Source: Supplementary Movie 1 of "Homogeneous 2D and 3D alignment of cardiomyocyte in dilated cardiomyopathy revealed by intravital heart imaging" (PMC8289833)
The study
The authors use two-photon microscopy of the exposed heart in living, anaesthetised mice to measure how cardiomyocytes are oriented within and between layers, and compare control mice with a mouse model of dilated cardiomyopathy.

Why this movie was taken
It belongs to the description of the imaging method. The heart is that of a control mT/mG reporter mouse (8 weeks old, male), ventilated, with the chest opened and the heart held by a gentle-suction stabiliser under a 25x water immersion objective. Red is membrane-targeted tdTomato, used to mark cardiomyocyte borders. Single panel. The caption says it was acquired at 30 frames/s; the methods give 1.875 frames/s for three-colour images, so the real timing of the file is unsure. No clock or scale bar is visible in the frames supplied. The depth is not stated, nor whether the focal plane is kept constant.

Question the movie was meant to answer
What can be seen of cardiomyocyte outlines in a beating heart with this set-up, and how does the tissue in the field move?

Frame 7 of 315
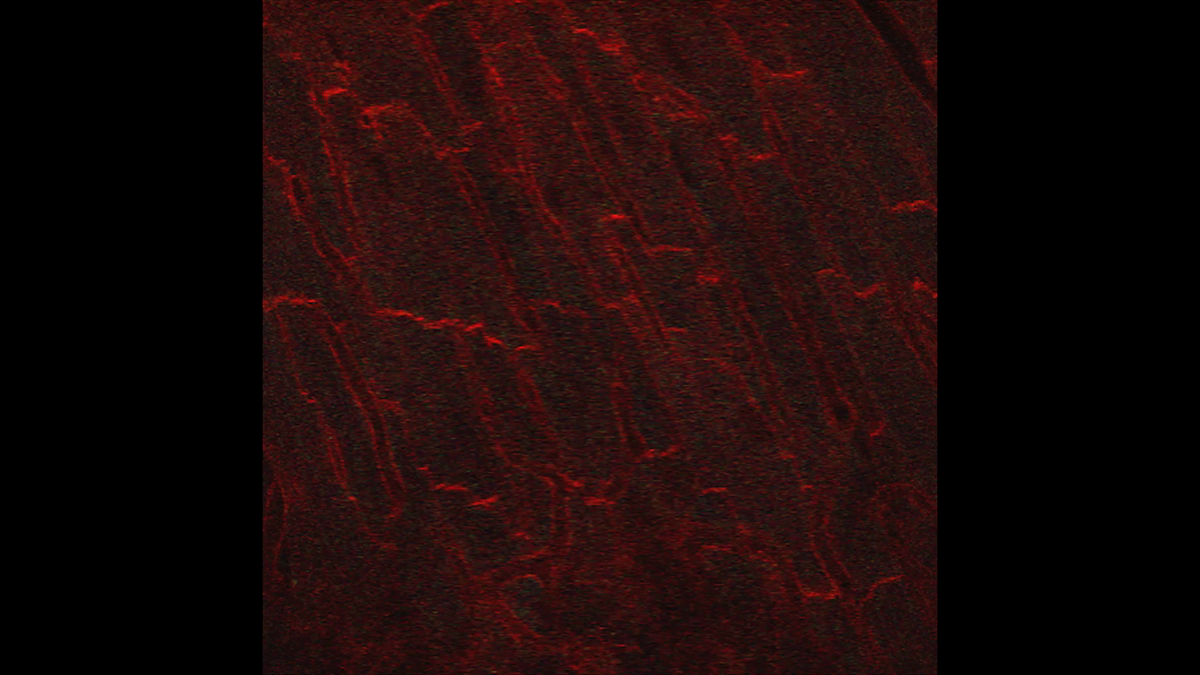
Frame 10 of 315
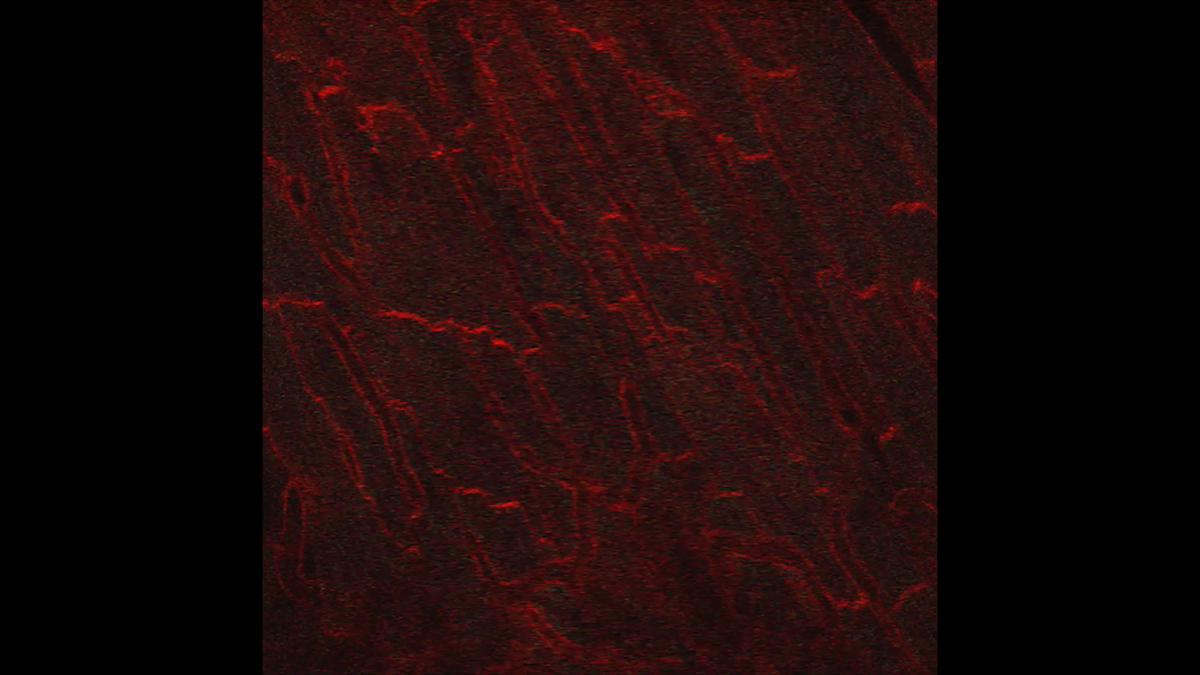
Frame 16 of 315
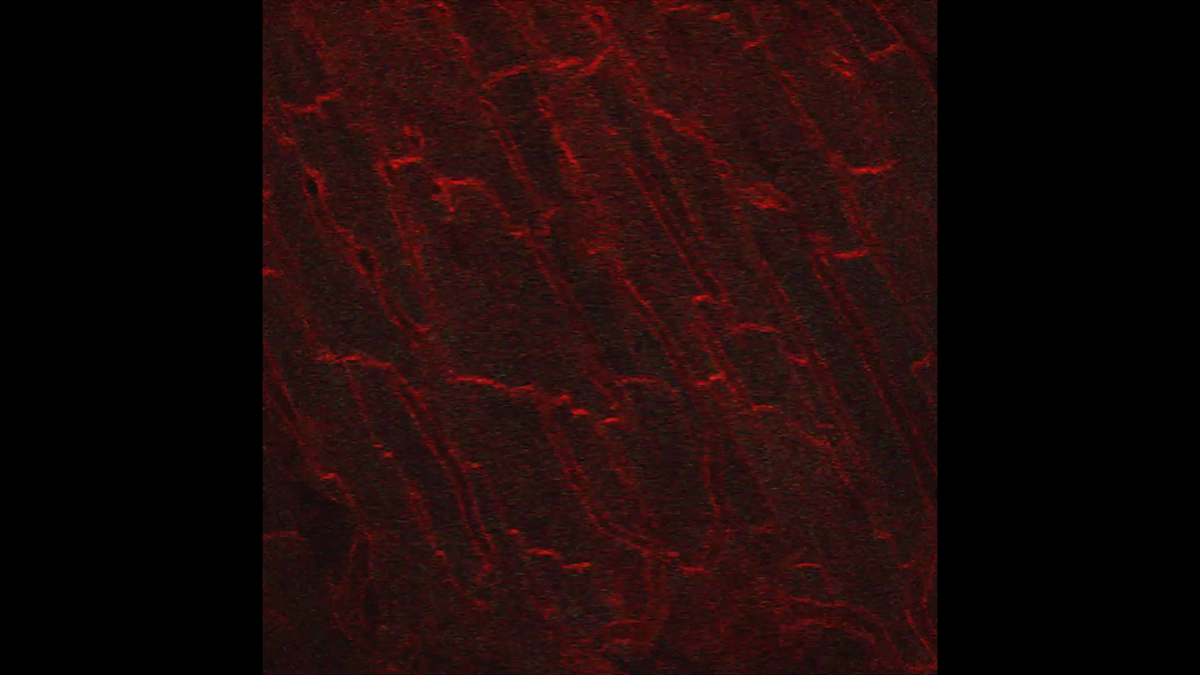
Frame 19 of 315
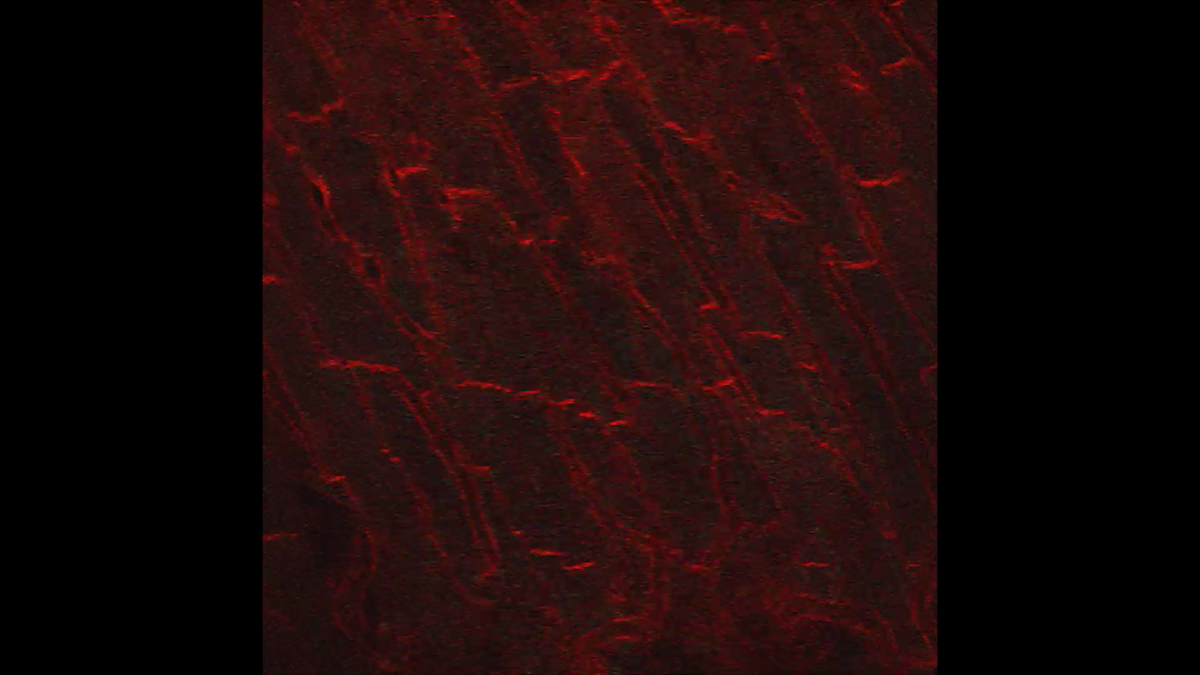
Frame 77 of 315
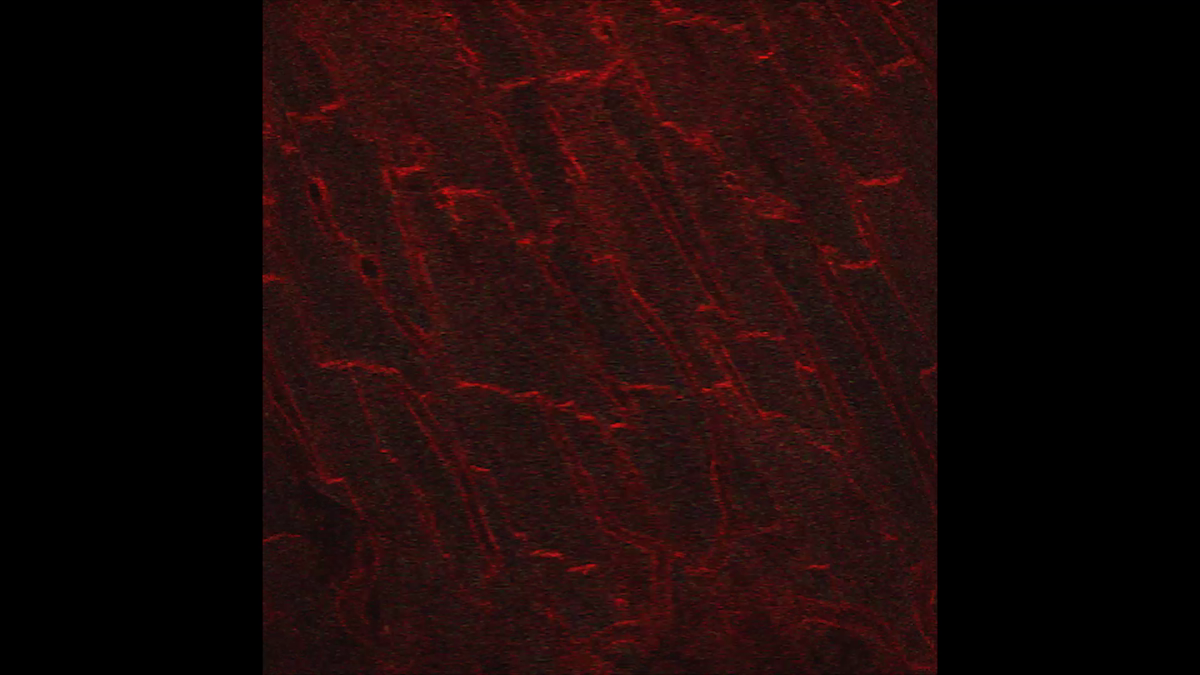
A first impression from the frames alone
Apparent myocyte angle changes with cycle phase, which could bias orientation measurements. Seen: the same border looks steeper in frames 7, 27, 63 and 161 and more inclined in frames 1, 54, 72 and 304; by eye the swing is several degrees, perhaps near ten. Inference: much of it is shear from scanning a moving wall, so an angle depends on the phase at which the image was taken. The study measures cardiomyocyte orientation and compares control with dilated hearts, whose motion may differ. A difference in motion could then pass for a difference in cell angle unless images are gated or corrected.

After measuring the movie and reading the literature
Scanning a beating heart tilts muscle cells
In this one movie heart muscle cells seem to tilt by about seven degrees with every heartbeat, roughly half because the laser draws the picture line by line while the wall moves, and the rest probably because the tissue itself deforms.

What cannot be tested comes first. There is no DCM time series, arrested heart or rotated scan, so whether this effect biases the paper's comparison of control and dilated hearts remains open. Everything below is one movie of one control mouse.

Heart muscle cells in it seem to swing with each beat. The file holds 105 distinct images. Tilt of the long borders runs from 25 to 36 degrees, and the swing has the same sign in 16 of 16 complete cycles, 4.0 to 9.5 degrees. The frames the reader called steep and inclined differ by about 6 degrees over the field and 7.4 in the upper-left window; I did not trace the single border named.

The reader's cause is about half of the story. A laser microscope draws its image row by row, so a wall sliding sideways slants a straight border by an amount set by wall speed. Measured shear follows sideways speed with r = 0.98 and the slope expected if drawing takes one image interval (0.99; 0.87-1.10 in each of 16 beats). Putting rows back in place, with motion learned from other beats, cuts the phase swing from 7.2 to 3.7 degrees and lessens it in 16 of 16 beats; the wrong direction raises it to 11.3 in 16 of 16. At the finest filter scale the counts are 14 and 15.

Some measurements do not fit scanning alone. The vertical stretch has a slope of 0.77, not 1; scan shear predicts too small a swing; and a swing of about 3 degrees remains in 16 of 16 beats. Near standstill the displaced tissue is about 4% narrower and 5% longer in the picture, turning cells about 2.5 degrees. I infer real deformation, though out-of-plane slip or incomplete correction could add.

The published stacks ran at 1.875 frames/s, over two beats per image, so their error would be blur or averaging, not this clean slant. In a simulation, averaging drew the angle towards the wall's movement in 5 of 5 averages at two of three filter scales, but the finest scale was unstable, the mirrored control mixed, and the published slice looks much sharper.

The authors already say slow imaging may widen control angles and enlarge the difference, and that the DCM heart may move less; they check fixed and cleared tissue. Their 2018 paper reports and corrects the same distortion; a review describes it. This is a known artefact with a useful number.

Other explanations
(a) Purely real fibre rotation: about 3%. Against: shear follows velocity, not position (dx/dy against X r 0.1); held-out correction reduces the swing and its reverse enlarges it in 16 of 16 beats.
(b) Purely scan artefact: about 10%. For: the model is smooth and strictly periodic, so correction may be incomplete. Against: a swing of the same sign remains in 16 of 16 beats, and dy/dx and dx/dx follow wall position.
(c) Different focal planes: minor. For: correlation with the quiet reference falls to 0.71-0.73 when displaced. Against: the same blocks match (95% usable, affine residual 2.6 px).
(d) Codec or repeated frames: rejected. Images repeat in threes and the signal has the beat period.
(e) Ventilation (150/min) rather than heartbeat: not excluded by pixels alone. At the stated 30 frames/s the cycle is 0.21 s (about 283/min), so cardiac; at 15 frames/s it would be about 141/min. The scan explanation does not depend on which.

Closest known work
Nearest: PMC6207786 (same group's 2018 method, passages opened): the image 'was distorted by the movement of the tissue during the scan period of each frame', corrected by rotation alignment and non-rigid registration. Same artefact; the passages give no fibre-angle size.
PMC8289833 (source, opened): same concern for the group comparison; blames averaging over beats and does not measure distortion.
PMC4428079 (review, passages opened): in-frame raster distortion varying with organ speed; gating and segment reconstruction.
PMC6079295 (passages opened): 30 frames/s mouse heart, row segments sorted by cardiac and breathing phase. Same remedy.
PMC5068188 (passages opened): MRI helix angles steepen in contraction in controls, not consistently in DCM patients; real phase-dependent angles exist at another scale.
Left as new: only the size of the angle error in one control movie and how much row timing explains.

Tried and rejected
- First angle estimate locked onto near-horizontal discs and scan lines; redone on the long-edge mode.
- First tracking used too small a search radius, gave a false double dip and a correction that failed to reduce the swing; redone with a coarse global shift.
- Scan-only prediction follows the angle (r 0.85) but is too small (slope 2.3); image unwarping used instead.
- Unwarping first used the same beats for fit and test; repeated held-out by beat, same result.
- Small window at the named border is too noisy for single images.
- 16-image averages at the finest scale unstable; mirrored control mixed.
- DCM against control motion cannot be measured from Movies 2 and 3.

